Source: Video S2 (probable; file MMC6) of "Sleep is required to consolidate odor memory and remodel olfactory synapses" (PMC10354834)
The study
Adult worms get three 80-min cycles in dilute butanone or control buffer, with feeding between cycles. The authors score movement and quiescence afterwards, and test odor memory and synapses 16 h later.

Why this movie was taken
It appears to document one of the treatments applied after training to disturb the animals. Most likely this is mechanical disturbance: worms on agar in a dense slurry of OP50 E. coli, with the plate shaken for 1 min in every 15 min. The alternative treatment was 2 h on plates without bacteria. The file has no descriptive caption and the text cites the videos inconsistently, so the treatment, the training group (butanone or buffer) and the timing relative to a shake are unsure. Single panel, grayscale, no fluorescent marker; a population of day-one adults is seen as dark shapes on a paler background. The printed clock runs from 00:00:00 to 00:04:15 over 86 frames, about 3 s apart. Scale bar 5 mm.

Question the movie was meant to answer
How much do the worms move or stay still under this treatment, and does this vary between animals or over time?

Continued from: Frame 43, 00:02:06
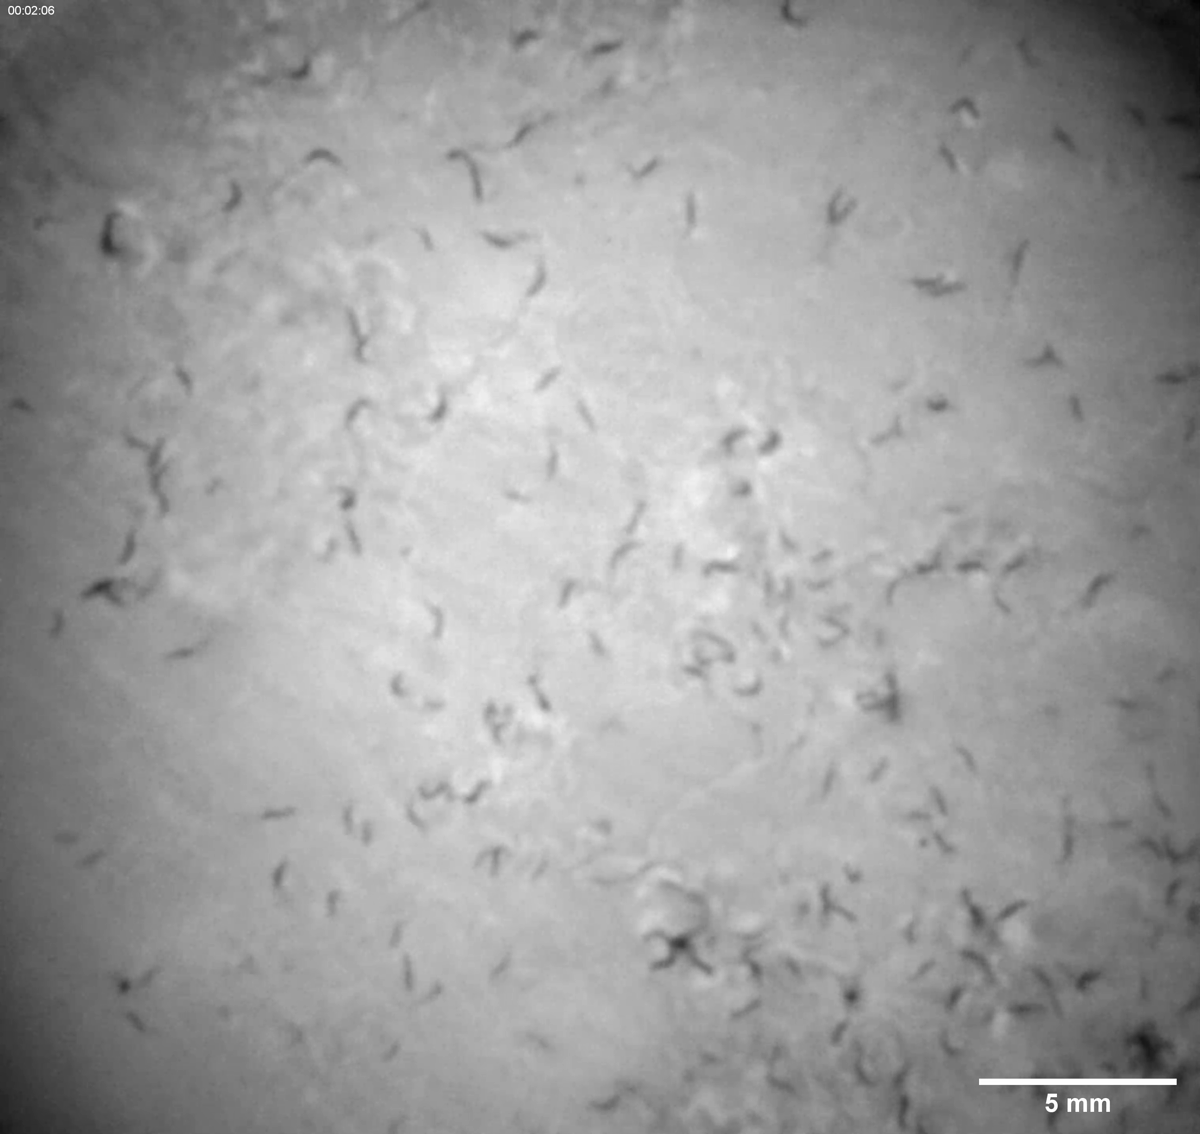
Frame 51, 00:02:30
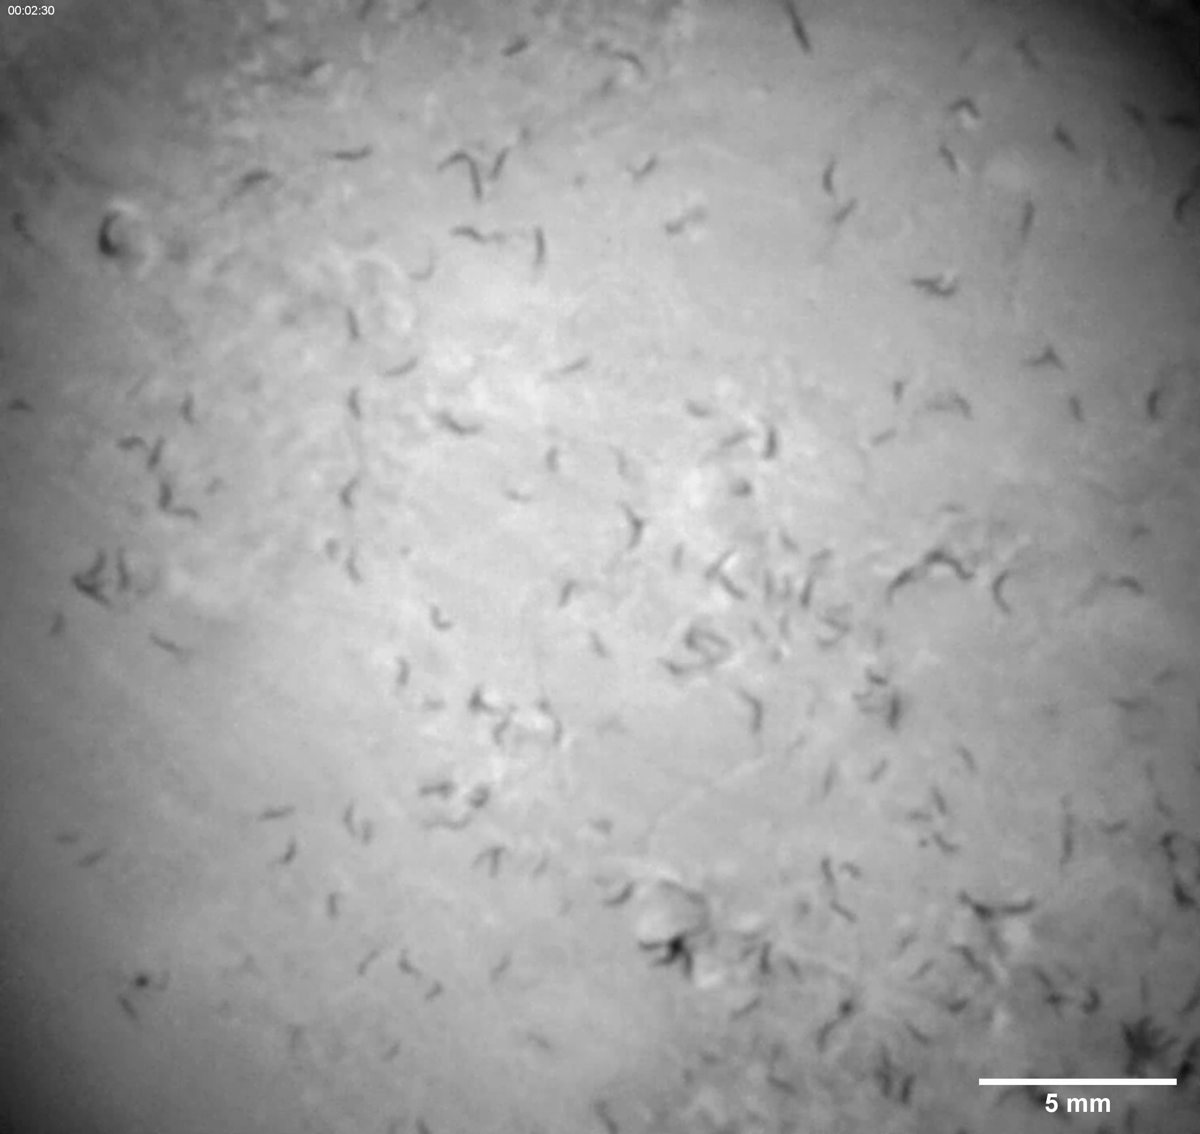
Two adults in contact just above the central ring bend vigorously without travelling. Linked end to end, they close into a near-circle by 2:15, open, close again by 2:21, then relax through a C to a chevron. The outline is about 2 mm long, too much for one worm of about 1 mm, and at 2:24 and 2:30 two separate bodies show. They change shape within 3 s, so contact does not hold them and they are not quiescent. Mutual pushing around a shared pale spot fits, and 3 s sampling could hide extra bends.

A curved worm just below the ring straightens, then hooks again after shifting about half a millimetre. In the upper half, another shortens to a dot and re-lengthens, again showing that compactness is brief. One adult left of the centre covers about 1.6 mm in 24 s (0.07 mm/s), quicker than earlier travellers, so the surroundings do not impose a uniform crawl.

Above the crowded lower edge, most of the scattered still group keeps its place and curvature, now for 2.5 min, while clusters nearby open and refold. In the most crowded corner a dense star of radiating bodies spreads. No worms start or stop together, so activity seems set animal by animal, though sleep itself remains untested.

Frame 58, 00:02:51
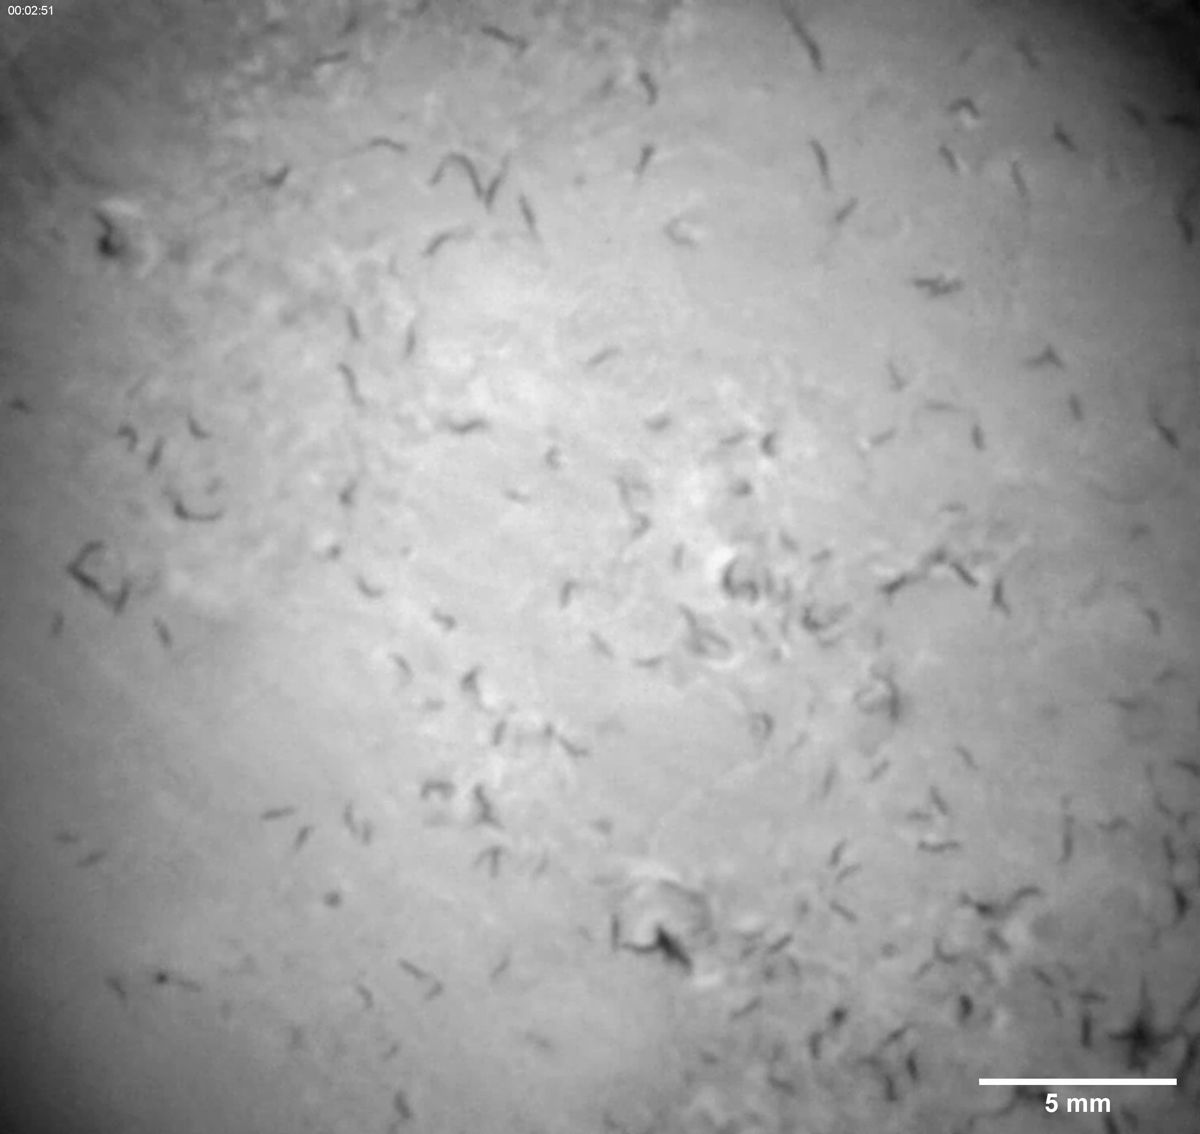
The worms keep up their animal-by-animal mix of effort and stillness, and the lower knot now shows how the surroundings can steer that effort. One adult at the left rim of the pale patch bends to follow its curve, then meets the dark knot by 2:48 and forms an angle against one of its arms, having shifted only about 1 mm. The patch is probably a drop, bubble or dent whose edge guides or holds bodies, which would help explain why knots persist without any social attraction.

Below the central ring, the hooked adult draws into a small loop within half a body length; the loop's outline looks long for one worm, so a second body or an old trail may complete it. Travelling adults elsewhere mostly cover 0.7–0.8 mm in 21 s, the quickest about 1.2 mm (near 0.06 mm/s).

Among the still worms above the crowded lower edge, one that had only re-bent slowly on the spot straightens between 2:42 and 2:51, ends against a dot-like body beside it and stops again, so it is alive and its stillness is reversible. Its neighbours have not changed since the start. At upper right, where bodies are sparse, one member of an overlapping pair opens a bend while several single worms hold, so crowding alone does not explain stillness. Sleep remains untested.

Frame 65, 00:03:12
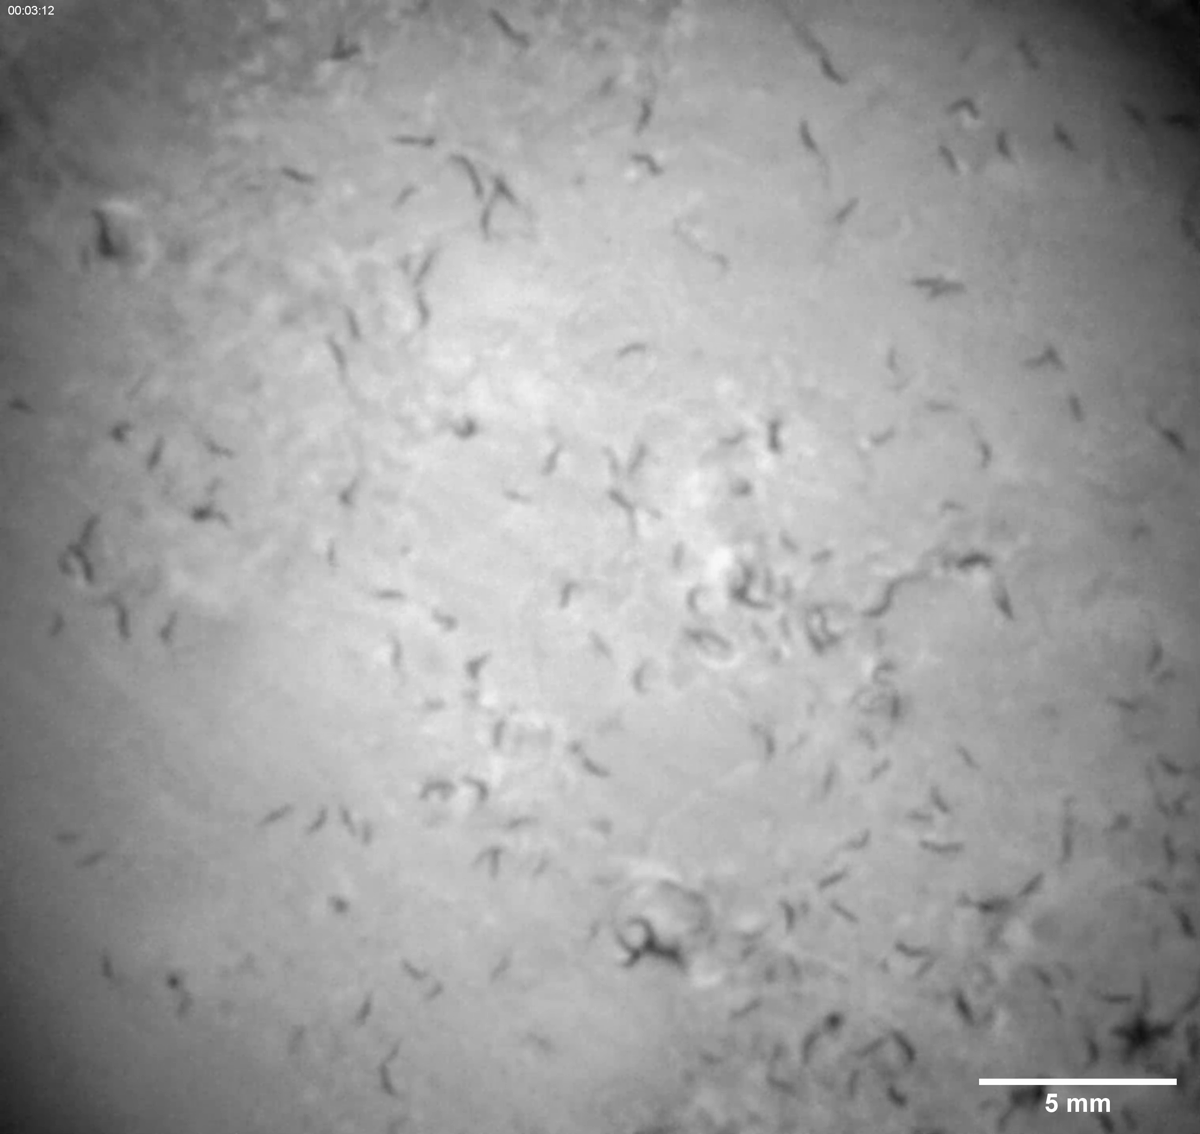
The worms hold to the same regime, active or still animal by animal, and the loops and contacts show how reversible their strong bends are. At the lower knot, one of the knot's own arms curls up over the patch while the adult that came round the rim swings against its neighbours, and together they close a near-ring from about 3:06, still present at 3:12. It is about 0.65 mm across, so roughly 2 mm round, which needs more than one 1 mm worm. The bodies are probably bending against the patch rim and each other. Below the central ring, the looped shape opens through a V to an extended body within about half a body length, so the tight posture was passing, not resting.

Toward the left edge, a member separates from the cluster, while two adults in the upper left converge nearly end to end. Trapping is therefore partial. The star in the most crowded corner, however, has nearly doubled its dark area since 2:06, so at least one aggregate lasts and probably gains members.

Near the upper edge, an adult covers about 0.9 mm in 21 s (0.04 mm/s) past unmoved neighbours. Above the crowded lower edge, most still worms have held posture for over 3 min while adjacent bodies re-bend. Longer quiescence is plausible, but arousability remains untested.

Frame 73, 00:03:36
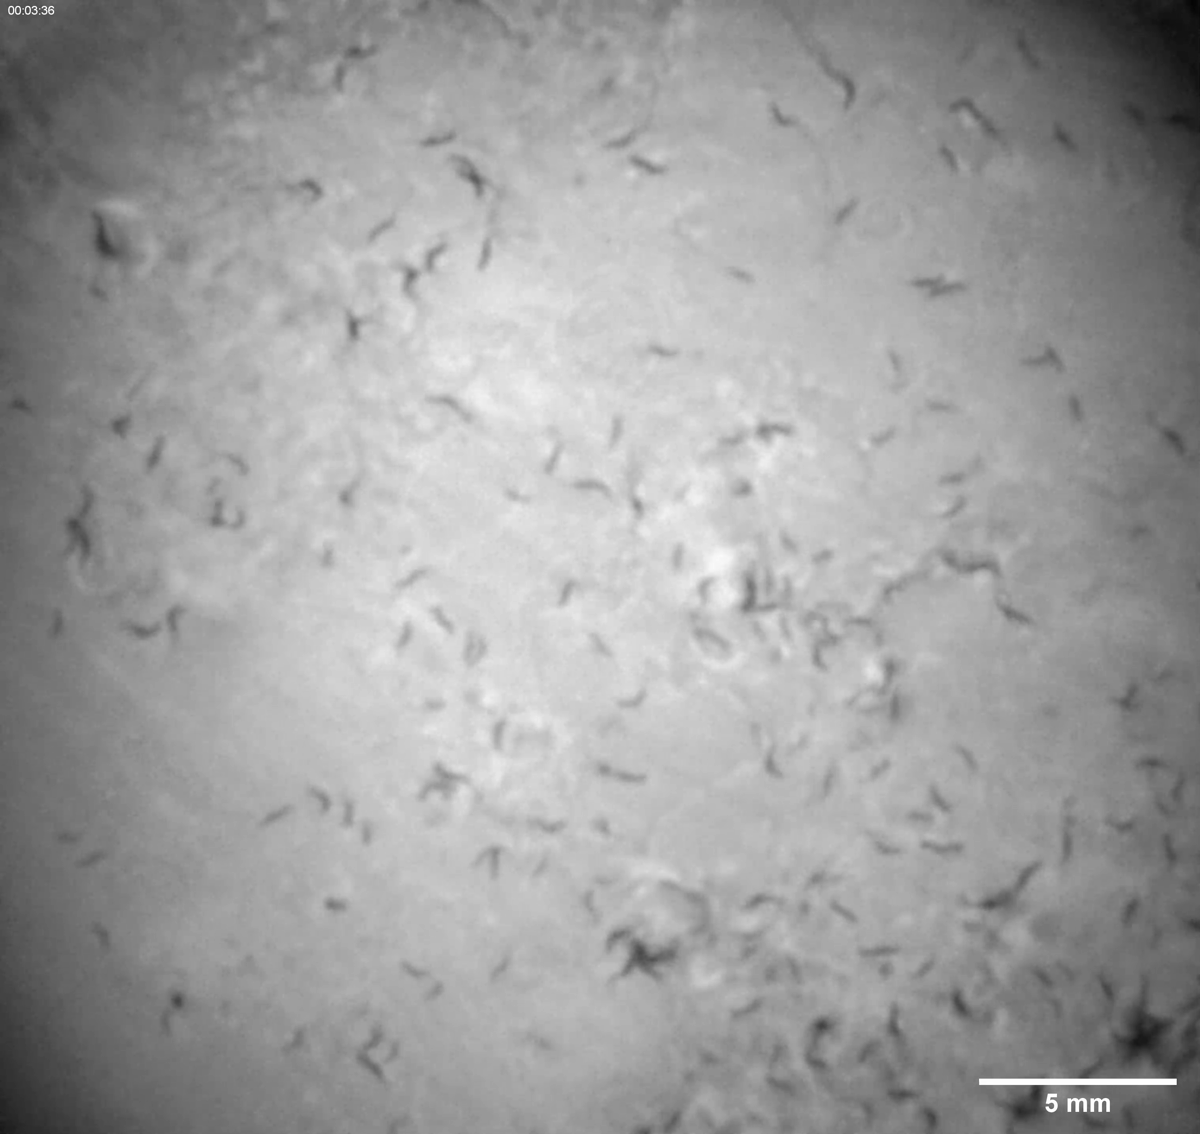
The worms stay in the same mixed regime, and travelling ones now give a clue to what they move through. Near the upper edge, two adults each advance about 0.6–0.8 mm in 24 s (about 0.03 mm/s) with faint thin trails behind them. If these are furrows, the surface there holds its shape, as thick bacteria or agar would; free fluid would not. That favours slow crawling over the earlier suggestion of thrashing in fluid, at least here.

At the lower knot, the shared near-ring lasts until 3:21, then opens within 3 s into splayed bodies that stay bunched. Its sudden release fits muscle relaxation in one member or the two slipping apart. Below the central knot, a C-shaped adult straightens by 3:24, turns and bends again, while left of it two arched worms come to overlap.

Most still worms above the crowded lower edge keep posture, now for over 3.5 min since the start, making a brief pause unlikely. The overlapping pair at upper right, which had re-bent earlier, changes little in this interval, so an animal can be active and then quiet within minutes. Sleep remains untested.

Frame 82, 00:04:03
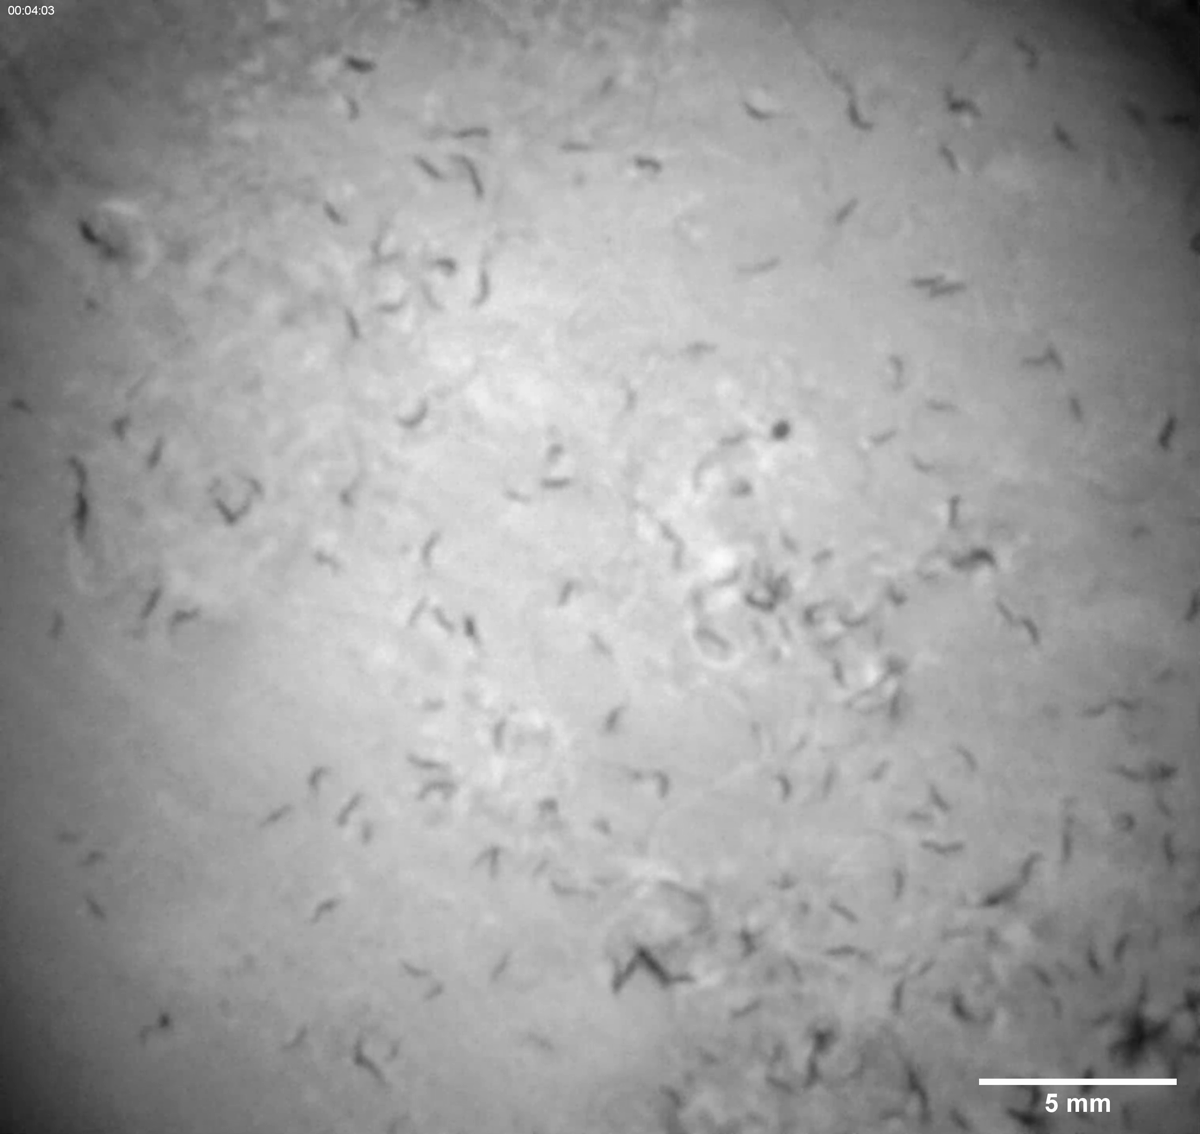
The adults stay in the same mixed regime, and a lasting trail strengthens the case for slow crawling on a surface that holds its shape. Near the upper edge, the trail-leaving worm moves about 0.6–0.7 mm in 27 s, and its line is still there behind it. Below the central knot, an extended adult shifts about 0.7 mm while its bend changes and one end hooks. Both move near 0.02–0.03 mm/s, well below usual food-free crawling. In other work, dwelling (slow, with frequent reversals) fills most of the time on OP50 and was not seen off food (PMC2762077), so this favours food or a resistive slurry without excluding lingering quiescence.

Strong bending continues in place: an adult above the central knot curls into a dot by 4:03, though tipping end-on could add to this. The lower knot refolds into a chevron, while the upper-left cluster loosens, so contacts remain reversible.

Most still worms above the crowded lower edge have now held posture for about 4 min, since the start, and the upper-right pair stays quiet through this interval. Prolonged quiescence gains weight for the unchanged individuals, but injury or death would look the same without a test of arousal.

